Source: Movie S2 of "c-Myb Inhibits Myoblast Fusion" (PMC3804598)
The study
The authors ask whether c-Myb plays a role in satellite cells, the stem and progenitor cells of skeletal muscle. They culture single myofibers from the extensor digitorum longus muscle of BALB/c mice on Matrigel; activated satellite cells leave the fiber and give rise to myoblasts. They change c-Myb levels with retroviruses and follow the cells.

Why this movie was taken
The culture, in enriched growth medium, was infected with a retrovirus carrying the c-Myb coding sequence without its 3′ untranslated region, plus eGFP on the same transcript. Green therefore marks infected cells; cells without green are taken as non-infected. A companion movie uses an empty eGFP virus. Single panel: phase contrast (grey) merged with eGFP fluorescence (green), 10× objective, in a region chosen to contain a myofiber surrounded by many infected cells. The caption gives one image every 3 min for 3 days from day four of culture; the file's exact frame timing is uncertain. No clock or scale bar.

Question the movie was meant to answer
How do myoblasts carrying the c-Myb virus behave over days in culture, in movement, division and fusion, compared with non-infected neighbours and control-virus cells?

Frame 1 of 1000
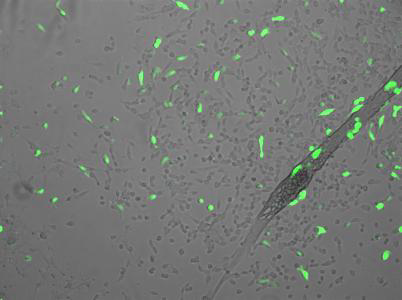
A single muscle fiber is acting as the source of a myoblast culture. Satellite cells normally sit quiescent between the fiber's membrane and basal lamina. Once activated, they crawl onto the Matrigel and proliferate as myoblasts, then typically leave the cell cycle and fuse into multinucleated myotubes. In blood progenitors, c-Myb supports proliferation and restrains differentiation, and its 3′ untranslated region is a target of microRNAs such as miR-150. The virus lacks that region, so its c-Myb should persist when cells would normally silence it. The experiment asks whether such cells still move, divide and fuse.

By now the outgrowth is well advanced: many small, mostly separate cells surround the fiber, and eGFP marks a minority of them. Infected cells line the fiber, singly and in small clusters, and also lie far from it as spindles or compact, rounded cells. Their eGFP brightness varies, probably reflecting differences in viral insertion or time since infection. If the vector is a standard gammaretrovirus, they must have divided to integrate it. The fiber's dark, granular end is probably contracted or degenerating, with a thin strand, perhaps an emptied basal lamina sleeve or connective tissue, beyond it. No clear myotubes are visible, so the population looks largely unfused, though one image cannot show who is dividing or migrating.

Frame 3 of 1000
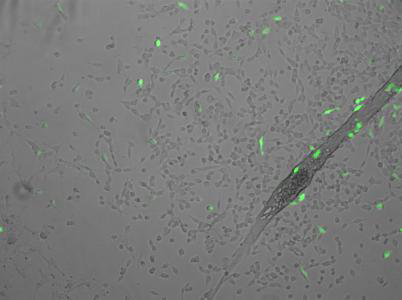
The culture has barely changed: the infected cells are still myoblasts clinging to the fiber or scattered around it, nearly all within a cell length of where they were. Pairs and clusters along the fiber keep their arrangement, and the spindle lying alone beside it stays put, so I see no clear division, fusion or detachment. That fits an interval of minutes, since cultured myoblasts typically crawl only tens of micrometres per hour.

eGFP looks weaker in nearly every cell at once, and the dimmest cells almost vanish. This is probably a change in exposure or in how the movie was processed, perhaps with some bleaching, because eGFP normally lasts about a day in cells and would not be lost together this fast. It does not show c-Myb falling. It does mean weakly expressing cells can pass for non-infected neighbours, so the comparison is safest with bright cells.

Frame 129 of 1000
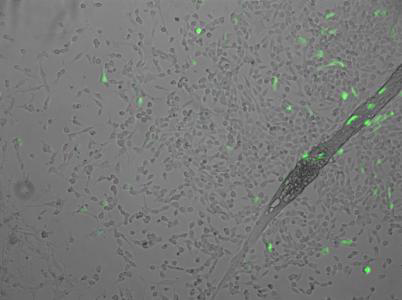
The myoblasts are actively migrating, and the infected ones move among the rest. Their positions have been reshuffled both on the fiber and in the surrounding field, whereas in the previous note nearly every cell was in place. c-Myb virus therefore does not freeze migration, though relative speeds cannot be judged by eye. Many infected cells on and beside the fiber lie along its axis, probably guided by its surface and matrix. Their positions keep changing, so the fiber acts as a track rather than a fixed anchorage.

One infected cell beside the fiber completes a division: a spindle rounds into a bright ball, splits into two touching bodies, and after nearly 20 frames as a pair the daughters move apart. Such lingering fits other fiber cultures, where sister satellite cells often stay together or rejoin (PMC3157006). The c-Myb virus thus does not block mitosis here, and division probably adds to the crowding around the fiber along with inward migration.

The fiber's granular end has drawn back slightly along its own axis, supporting slow contraction or degeneration. I see no clear myotube. One long, curved eGFP-positive profile above the fiber could be a stretched cell or cells touching end to end, so it is not evidence of fusion.

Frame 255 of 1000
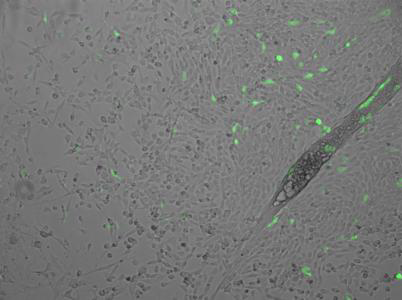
The non-infected cells near the fiber are changing from a loose crowd of compact cells into a dense sheet of flattened, elongated cells. They now run in parallel, swirling streams, while the sparser cells far from the fiber still look mostly separate. Crowding and contact guidance probably drive the alignment. In other myoblast cultures it often precedes fusion, but I cannot see myotube boundaries, and fibroblast-like cells also form such streams.

Infected cells keep migrating and dividing, and mostly remain short and separate within these streams. On the open ground below the fiber, one stays rounded for at least 16 frames, becomes two-lobed, lingers as a single-looking profile and then resolves into two lasting cells. Away from the fiber, another rounds up, cleaves into two lobes and draws apart into two bodies in line. Both are probably mitoses, with daughters that overlap for a while before parting. The long eGFP streak on the fiber follows a gathering of several infected cells there, so end-to-end contact is as likely as fusion.

The fiber's granular, vacuole-like texture has spread along its length and its tip has enlarged vacuoles, favouring progressive degeneration over contraction alone.

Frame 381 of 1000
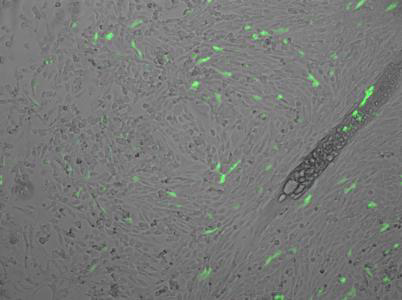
Myoblasts are colonising the open ground away from the fiber, and infected cells take part. The sparse side of the field has filled with flattened cells, and the aligned streams now reach well into it. Several infected spindles have moved outward from the crowded zone near the fiber, probably guided by their neighbours' alignment and by freer space. Growth medium probably adds cells through division as well.

Rounding up has two outcomes among infected cells. Beside the fiber, one rounds only briefly, becomes two-lobed and stretches into two bodies joined by a narrow waist, as cytokinesis would give, though the daughters then overlap. In the sheet facing the fiber's tip, another stays rounded for nearly 20 frames but respreads as one spindle. An infected neighbour then crawls up and touches it, so the resulting pair is contact, not division.

The long eGFP streak on the fiber has broken into separate bodies, so it was more likely touching cells than a myotube. Infected cells remain short and unfused; fusion among non-infected cells is still unresolved.

The fiber's vacuoles have enlarged and spread along its shaft, as expected of continuing degeneration.

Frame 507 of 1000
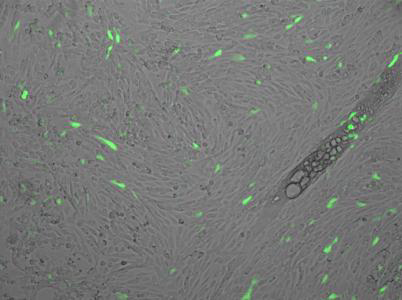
The myoblast sheet is closing to near confluence while infected cells keep travelling and dividing inside it. Aligned, swirling streams now cover much of the formerly sparse ground. Infected cells near the swirl's centre, first lying abreast, moved outward along one stream in single file, probably steered by their neighbours' alignment. They briefly joined end to end into a streak several cells long, then parted; one stayed a thin spindle and later shortened. The streak was therefore contact and reversible crawling, not a lasting myotube.

Mitosis in c-Myb-infected cells is now clear at the sheet's outer side. An infected cell rounds up beside a spindle, cleaves into two lobes and gives two daughters, which crawl off with the spindle as a trio. In the swirl, another stays rounded for about 16 frames, becomes two-lobed, briefly looks single again and ends as two dimmer cells apart, probably also a division.

Infected cells still look short and unfused, but no myotubes are clear among non-infected cells either, so this shows no selective block to fusion.

The fiber's vacuoles have grown rounder and larger, probably partly by merging, as degeneration advances up the shaft. Infected cells still crawl along it, so they do not depend on its being intact.

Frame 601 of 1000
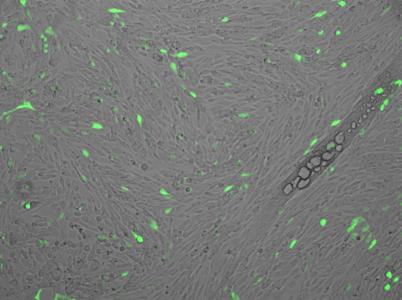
The fiber is passing from swelling to collapse. Its crowded vacuoles have reduced to a looser chain, the large one at the tip has shrunk, and the shaft has narrowed and cleared. Vacuoles are probably merging and emptying as the membrane and contractile core fail. Infected cells that had gathered among the vacuoles are now spread along the fiber's flanks, many toward its less vacuolated end, so they still use it as a track.

In the sheet, c-Myb-infected myoblasts keep migrating and mostly stay separate. Two met end to end in the swirl, then moved apart, so alignment and contact alone did not bring fusion. At the outer side, two others converged where a long, branched profile now lies; this could be overlap, one spread cell or early fusion, and needs following.

A bead-like eGFP string nearby was a smooth process a few frames earlier. It could be a thin cell process beading as it retracts or a fragmenting, dying cell. Non-infected cells form dense streams but still show no clear myotubes, so no difference in fusion has emerged.

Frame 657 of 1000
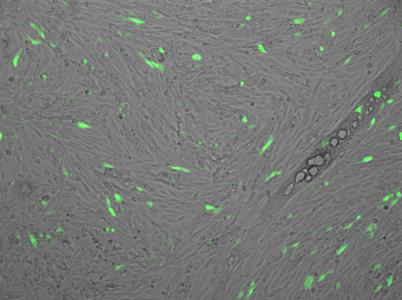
Alignment in the sheet sets an axis for c-Myb-infected myoblasts but not a direction of travel. Beside the fiber, one infected cell advances along its axis while another leaves the flank the opposite way, past the tip. In the swirl, one myoblast alternates between short and stretched while crawling, then shortens and turns into a crossing stream. That is probably repeated front extension and rear retraction, with neighbours guiding the turn.

The branched profile at the sheet's outer side separates into two cells that crawl away from each other, so it was contact rather than the early fusion I left open. The bead-like string soon becomes a smooth process again among arriving infected cells, which weakens the reading of a dying cell. In the upper swirl, two infected cells that travelled in line now touch or overlap lengthwise. Given earlier separations, this is contact, not yet fusion. No myotubes stand out among non-infected cells either.

The fiber's vacuole chain is sparser, and a large lobed vacuole suggests merging, so degeneration continues slowly.

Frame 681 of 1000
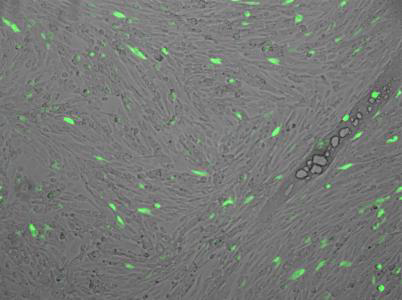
The myoblasts are making and breaking contacts while sliding in opposite directions along the same streams. Beside the fiber's tip, one bilobed profile separated into two infected cells, one passing beyond the tip and the other lagging. An in-line profile in the swirl likewise became two short bodies. Neither was preceded by visible rounding, so both are probably overlapping cells parting rather than mitoses. In the upper swirl, two infected cells crawled toward the fiber's side while others moved away, so c-Myb-infected cells remain motile despite crowding.

The lengthwise contact noted earlier there now looks like one shorter spindle; overlap, a single cell or fusion all remain possible, but no myotube has formed. At the sheet's far lower side, an infected spindle compacts into a teardrop, then lengthens again as it reaches dimmer infected cells already lying there. It never becomes a smooth ball, so its two-lobed look is probably contact, not division.

The fiber's end vacuole lost its dark rim, probably collapsing. The lobed vacuole separated into adjoining profiles, weakening my earlier reading of merging.

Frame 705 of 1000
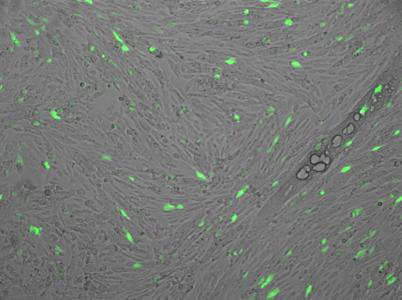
Infected myoblasts keep testing contacts and parting without joining. Beside the fiber, one bright, compact spindle stretches into a long thin streak along the stream, then resolves into two dimmer spindles in line. No rounding preceded this, so two stacked cells sliding apart is likelier than mitosis, and the streak was not a nascent myotube. Deeper in the swirl, two infected cells travel together toward the fiber's side, end to end but still distinct.

Toward the sheet's outer side, an infected cell spreads against dimmer infected neighbours, contracts into a bright compact body with a short tail as one of them moves off, then turns ragged as it begins to respread. No pair of equal lobes forms, so this is probably contact and reshaping rather than division.

The failing fiber still supports traffic both ways: one infected cell crawls among the vacuoles toward the less vacuolated end, while another on the opposite flank heads for the tip. The lobed vacuole is now clearly resolved into adjoining round compartments, further weakening the merging interpretation. Non-infected cells show no clear myotubes either.

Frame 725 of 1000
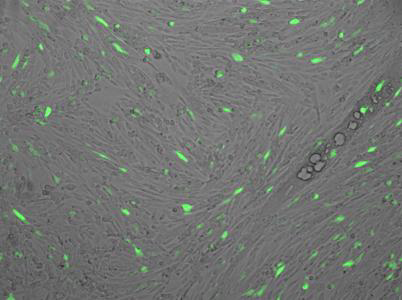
The infected myoblasts keep exchanging neighbours, and one contact now ends differently. In the upper swirl, two cells lying in line separate, one crawling outward and the other staying behind, so the lengthwise contact there was overlap, not fusion. Deeper in the swirl, the two bodies I described as travelling end to end draw into one continuous streak, then one compact cell with a short tail. That could be a single stretched myoblast retracting its rear, overlap or fusion of two; nuclei are not resolved, and it has not formed a myotube.

The compact cell at the outer side stretches into a single long spindle, trails a dimmer infected cell in line behind it, then pulls clear of it without dividing.

An infected cell beside the fiber creeps toward its tip and rounds up between vacuoles, while a neighbouring spindle moves the other way. One compartment of the vacuole cluster disappears as a vacuole farther along the shaft enlarges. Degeneration is therefore still reshaping the remnant, probably by rupture, local merging or swelling.

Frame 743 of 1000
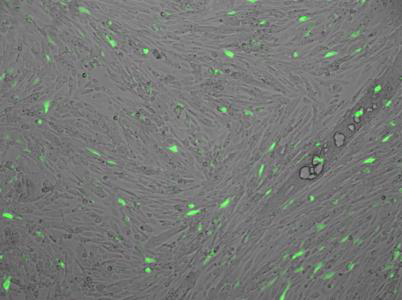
One infected myoblast is working its way into the failing fiber. It elongates from the fiber's flank toward the vacuole cluster, compacts against it, then spreads over the upper vacuole, probably using the remnant's surface and matrix as footing. Around it, the tip vacuole broadens as a small neighbouring compartment loses its boundary, favouring local merging, while a round vacuole farther up the shaft becomes indented. The cell may be deforming some vacuoles, but it cannot explain the more distant change.

In the swirl, the compact profile I had left open as possible fusion comes apart into a small round body and a spindle. No mitotic rounding precedes this and the parts are unequal, so it was two overlapping cells. Nearby, a long, thin cell shortens while moving along its stream, again showing reversible stretching. Infected cells on opposite sides of the fiber travel in opposite directions. No clear myotube appears in either population.

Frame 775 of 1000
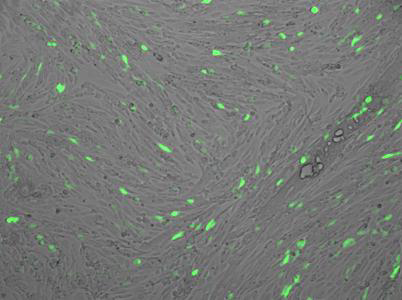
The infected myoblasts are still cycling, and one now gives the clearest division so far. Near the swirl's centre, a spindle retracts into a bright ball, becomes two-lobed and draws apart into two similar spindles lying in line along the stream. At the sheet's far outer edge, another infected cell stays rounded longer, then becomes bilobed, probably dividing too, though its daughters have not separated. Rounding probably reflects loosened adhesion and cortical tension as the spindle assembles, followed by cytokinesis and respreading. Cells carrying the c-Myb virus can therefore complete mitosis in a crowded sheet, but this does not show that they divide faster than their neighbours.

The cell on the upper vacuole slides off to the fiber's flank, so my reading that it was working its way into the fiber is weakened; it probably crossed the surface. The indented vacuole farther up the shaft shrinks into two small compartments, so the remnant keeps collapsing. Neither population shows a clear myotube.

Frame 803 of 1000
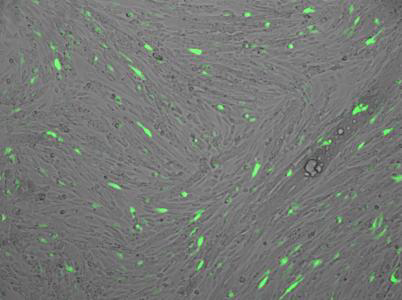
Two infected myoblasts near the fiber's tip now come closer to a fusion candidate than any pair so far. They approach, lie side by side, turn together across the stream, then are replaced by one longer, brighter spindle that persists to the end of the interval. Fusion would pool their eGFP, but stacked cells would look the same, and earlier profiles like this came apart.

Deeper in the swirl, several infected cells swing from lying abreast into a file along a stream leading away, staying separate, so guidance by neighbours is probably reorienting them.

The bilobed cell at the sheet's far edge goes on to cleave: its lobes draw out into two distinct bodies that briefly part, then touch again, dim and slip toward the edge of view. With the long rounding before it, this is probably a second completed division, though the daughters cannot be followed further.

The cell that crossed the tip vacuole crawls along the fiber toward its less vacuolated end. The shaft's vacuole chain shrinks to one small compartment and the tip cluster rounds up, as collapse continues.

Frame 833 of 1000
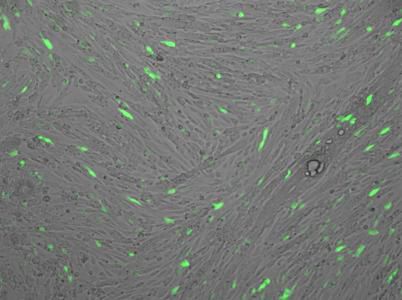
The fusion candidate beside the fiber's tip now looks more like two cells than one. The long spindle shows paired bodies, then a single profile, then two offset spindles before becoming one waisted streak again. Sliding overlap explains this better than a pooled cytoplasm, so I downgrade it.

An infected cell at the sheet's far lower outer edge rounds into a bright ball, elongates and is replaced by two small bodies in line, consistent with mitosis in a crowded sheet.

The file in the swirl breaks up: its leading cell crawls toward the fiber while the two behind move outward, again showing that alignment sets an axis, not a direction. On the fiber, one infected cell passes the shaft vacuole toward the less vacuolated end.

A second shaft vacuole swells while the tip cluster simplifies, so collapse is not one-way. Among non-infected cells, a long narrow band crosses the swirl; it could be an early myotube or bundled cells.

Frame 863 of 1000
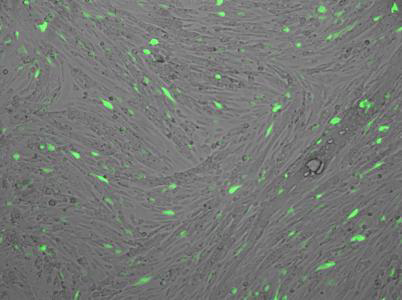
The infected pair beside the fiber's tip finally parts, settling the fusion question I had left open. The waisted streak thins and lengthens along the stream, its upper body then brightens and separates, and the cells end as a compact body ahead of a spindle. No rounding precedes this, so two myoblasts probably slid apart; a fused cell would not normally come undone. Near the tip, a bilobed infected profile also resolves into two small bodies, one staying and one moving beyond the fiber; overlap or division could explain that.

In the swirl, two infected cells on neighbouring paths travel in opposite directions, one outward and one inward, so motility persists at confluence.

On the fiber, clustered infected cells sort themselves: one compacts beside the shaft vacuole while others gather nearer the less vacuolated end. That vacuole flattens and shrinks, reversing its recent swelling. The narrow non-infected band across the swirl persists as one continuous body while it shifts and turns slightly with the stream. That favours an early myotube over bundled cells or a border between streams, though nuclei are still unresolved.

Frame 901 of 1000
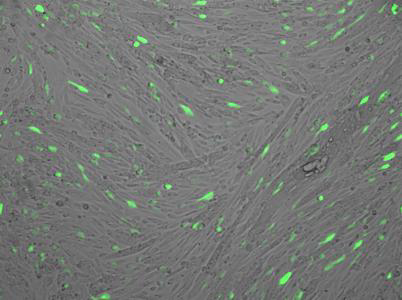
Non-infected cells are probably now fusing, while infected cells beside them stay single. The band across the swirl persists, and more long, smooth, parallel-edged bands without visible eGFP have sharpened, mainly along the stream between the swirl and the fiber. Their length, well beyond single spindles, suggests young myotubes formed by end-to-end fusion, though individual nuclei and membranes are unresolved. This strengthens a difference between the populations, as expected if persistent c-Myb blocks fusion: in other work continuous c-Myb prevents myotube formation (PMC4604482). The rarity of infected cells and the lack of a control here leave that unproven.

Infected cells still change shape reversibly. Beside the fiber, a streaked cell rounds up, then respreads as one spindle beside a neighbour, without dividing; another at the sheet's lower edge shortens from a long spindle. Along the fiber, the infected cluster loosens into a file as the tip vacuole buckles and flattens and the shaft vacuoles dwindle.

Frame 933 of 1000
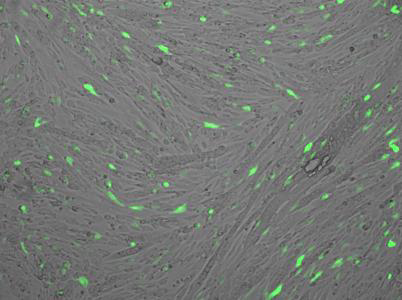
The non-infected bands last and consolidate, which strengthens the reading that they are young myotubes. In the swirl, one band keeps its outline and now looks broader, while another stays distinct along its lower part between the swirl and the fiber, though its upper part is less clear. The bands carry no obvious eGFP, but their nuclei remain unresolved.

Infected myoblasts meet their alignment requirement for fusion without joining: three converge from opposite directions along a curved stream in the lower swirl and form a head-to-tail file with gaps between them. In the upper swirl, a touching pair separates, one cell crawling outward and the other inward, as sister cells or passing neighbours could. Farther out, a long spindle compacts, then elongates again and turns inward without dividing. This is what a block to fusion with motility preserved would look like, though I cannot attribute it to c-Myb here.

The fiber's buckled tip vacuole rounds up again, so its collapse was partly reversible, probably through swelling.

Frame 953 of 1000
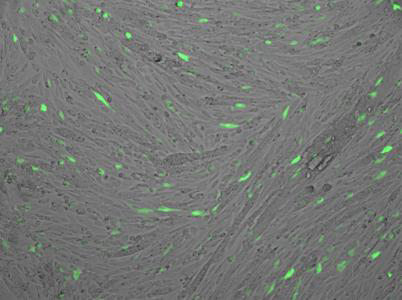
The c-Myb-infected myoblasts in the lower swirl now crawl as a convoy, yet still do not join. The three cells I described in file advance along the stream toward the fiber's side. The trailing two close their gap until nearly touching, but each keeps its own bright body, as before in contacts that came to nothing. Meanwhile the longest non-infected band between swirl and fiber keeps its outline, and the swirl band persists though its ends shift slightly, supporting stable young myotubes.

Beside the fiber, one infected cell stretches into a long spindle along the flank, then shortens nearer the tip, so it extended its front and pulled in its rear. Beyond the tip, another rounds up brightly and respreads as one spindle; its neighbour was already there, so no division is shown.

Two dark bodies without eGFP leave the vacuole cluster and round up beyond the tip, either shed fiber debris or non-infected cells moving off. The tip vacuole narrows again, so its recovery was brief.

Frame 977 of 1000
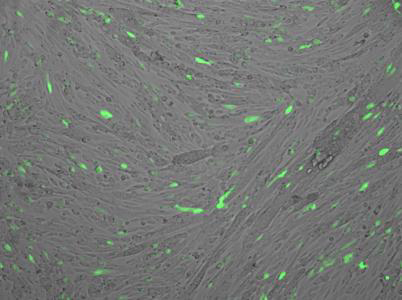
The c-Myb-infected convoy breaks up as its members meet other cells, producing two new contacts but no proven fusion. The leader turns the corner into the crossing stream, where an infected cell coming the other way meets it head-on; they end as one kinked streak with a brighter lower end. Behind them, the trailing pair closes its gap into a continuous profile. Without resolved membranes or nuclei, touching or overlap remains likelier, since most such profiles have come apart. In the upper swirl, a long spindle shortens, spreads and reorients without dividing.

Among non-infected cells, the broad swirl band draws into a sharper, shorter body with tapered ends. That could be a young myotube thickening or retracting, or one large cell, so its identity is less secure than the longer band nearer the fiber, which persists.

The two dark bodies beyond the tip flatten and shift along the stream, favouring non-infected cells over debris. The tip vacuole cluster becomes smaller compartments, consistent with continuing collapse.

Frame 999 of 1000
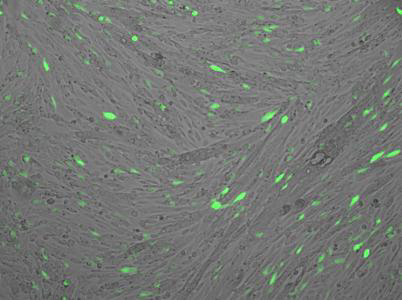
The kinked contact I left open was not fusion: the two c-Myb-infected myoblasts separate almost at once. The convoy leader continues along the crossing stream toward the fiber's side, and the oncoming cell draws back into a smaller body beside it. The trailing pair's streak shortens into two bodies, then one bright compact profile, probably overlap, though the movie ends before it resolves. In the upper swirl, one spindle rounds into a ball and stays round. The same cell had already rounded and respread as one spindle shortly before, so this is as likely reversible rounding as entry into mitosis, and no division follows.

Among non-infected cells, the broad swirl band stretches and flattens along its stream, so its shortening was reversible and its myotube identity stays uncertain. The longer band persists. Infected cells thus end motile and mostly single, as a fusion block would predict, but only the control can attribute this to c-Myb.

The dark bodies beyond the tip round up again, reopening dying cells or debris. The tip's compartments enlarge, probably by merging or swelling, so collapse is not steady.

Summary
Satellite-cell progeny of a muscle fiber proliferate as motile myoblasts, guide one another into alignment and, when differentiating, fuse into myotubes. At the captioned 3 min per frame the file spans about 50 h, used below; if it spans three full days, hours lengthen by about 40%. A companion file has nearly the frame number its 3-min caption predicts, which favours 3 min.

At frame 1, mostly separate cells surround the fiber. By frame 255 (about 13 h), non-infected cells near it form parallel streams, which approach confluence across the field by frame 507 (about 25 h), probably through division and spreading. Infected cells crawl throughout, make and break contacts, and divide repeatedly, early (frames 97–123) and late (frames 753–771). Detectable infected bodies rise from about 27 to about 80, partly because eGFP also brightens. A smooth band without visible eGFP appears in the swirl by about frame 803–823 (40–41 h) and persists; longer ones join it near the fiber from about frame 883–901 (44–45 h). They are probably young myotubes. Infected cells remain short and mostly single at frame 999. The fiber vacuolates, then from about frame 601 (30 h) collapses unevenly to a remnant.

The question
Partly answered. Myoblasts carrying the c-Myb virus stay motile to the end, in both directions along streams (frames 657, 681 and 863), and complete mitosis: the clearest cases are at 97–123, 479–507, 753–771 and 809–839. No infected myotube was proven: most candidate contacts parted (601–621, 705, 743, 863, 979), and the last is unresolved. Probable myotubes without visible eGFP are present from about 803–823 onward, consistent with a cell-autonomous fusion block. In the empty-virus movie, a dim eGFP signal fills a long band and lasts from about frame 792 to the end (865), probably an infected myotube; I found no equivalent here by frame 999. Infected cells there also divide and crawl. This supports the block, as does other work in which continuous c-Myb prevents myotubes (PMC4604482). It is still one field per virus; non-infected bands appear earlier in the control culture, nuclei are unresolved, and dim eGFP could be missed. Rough frame-to-frame steps of infected cells shorten as the sheet closes. Those in the control are similar or larger at frames 241–480 and smaller after 480, so no consistent speed difference is shown, although elevated c-Myb increased C2C12 migration elsewhere (PMC4604482).

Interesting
1. The fiber vacuolates before it collapses, and individual vacuoles shrink, swell and reshape (725–999). A large vacuole also forms at the fiber end in the empty-virus movie, so c-Myb is not needed for it. Fluid imbalance or membrane failure could cause this. The sequence is clear, the mechanism a guess. Membrane and lysosome dyes, calcium imaging and osmotic changes would test it, with uninfected fibers as controls.

2. Infected cells travel both ways along the same streams (657, 681, 863), so alignment seems to set an axis without a shared direction. I am fairly confident of this for infected cells; non-infected cells were not tracked. Labelling all nuclei and tracking them, with polarity markers and on patterned substrates, would test it.

3. Rounding does not always mean division. Some infected cells round up brightly for many frames, then respread as one spindle (299–327, 785–811), and one does so and then rounds again (949–999). Missed division is unlikely where cells were followed almost frame by frame, leaving reversible detachment or abortive mitosis; confidence is moderate. Histone and cell-cycle reporters would separate these, and counting both outcomes in empty-virus cells would show whether c-Myb matters.

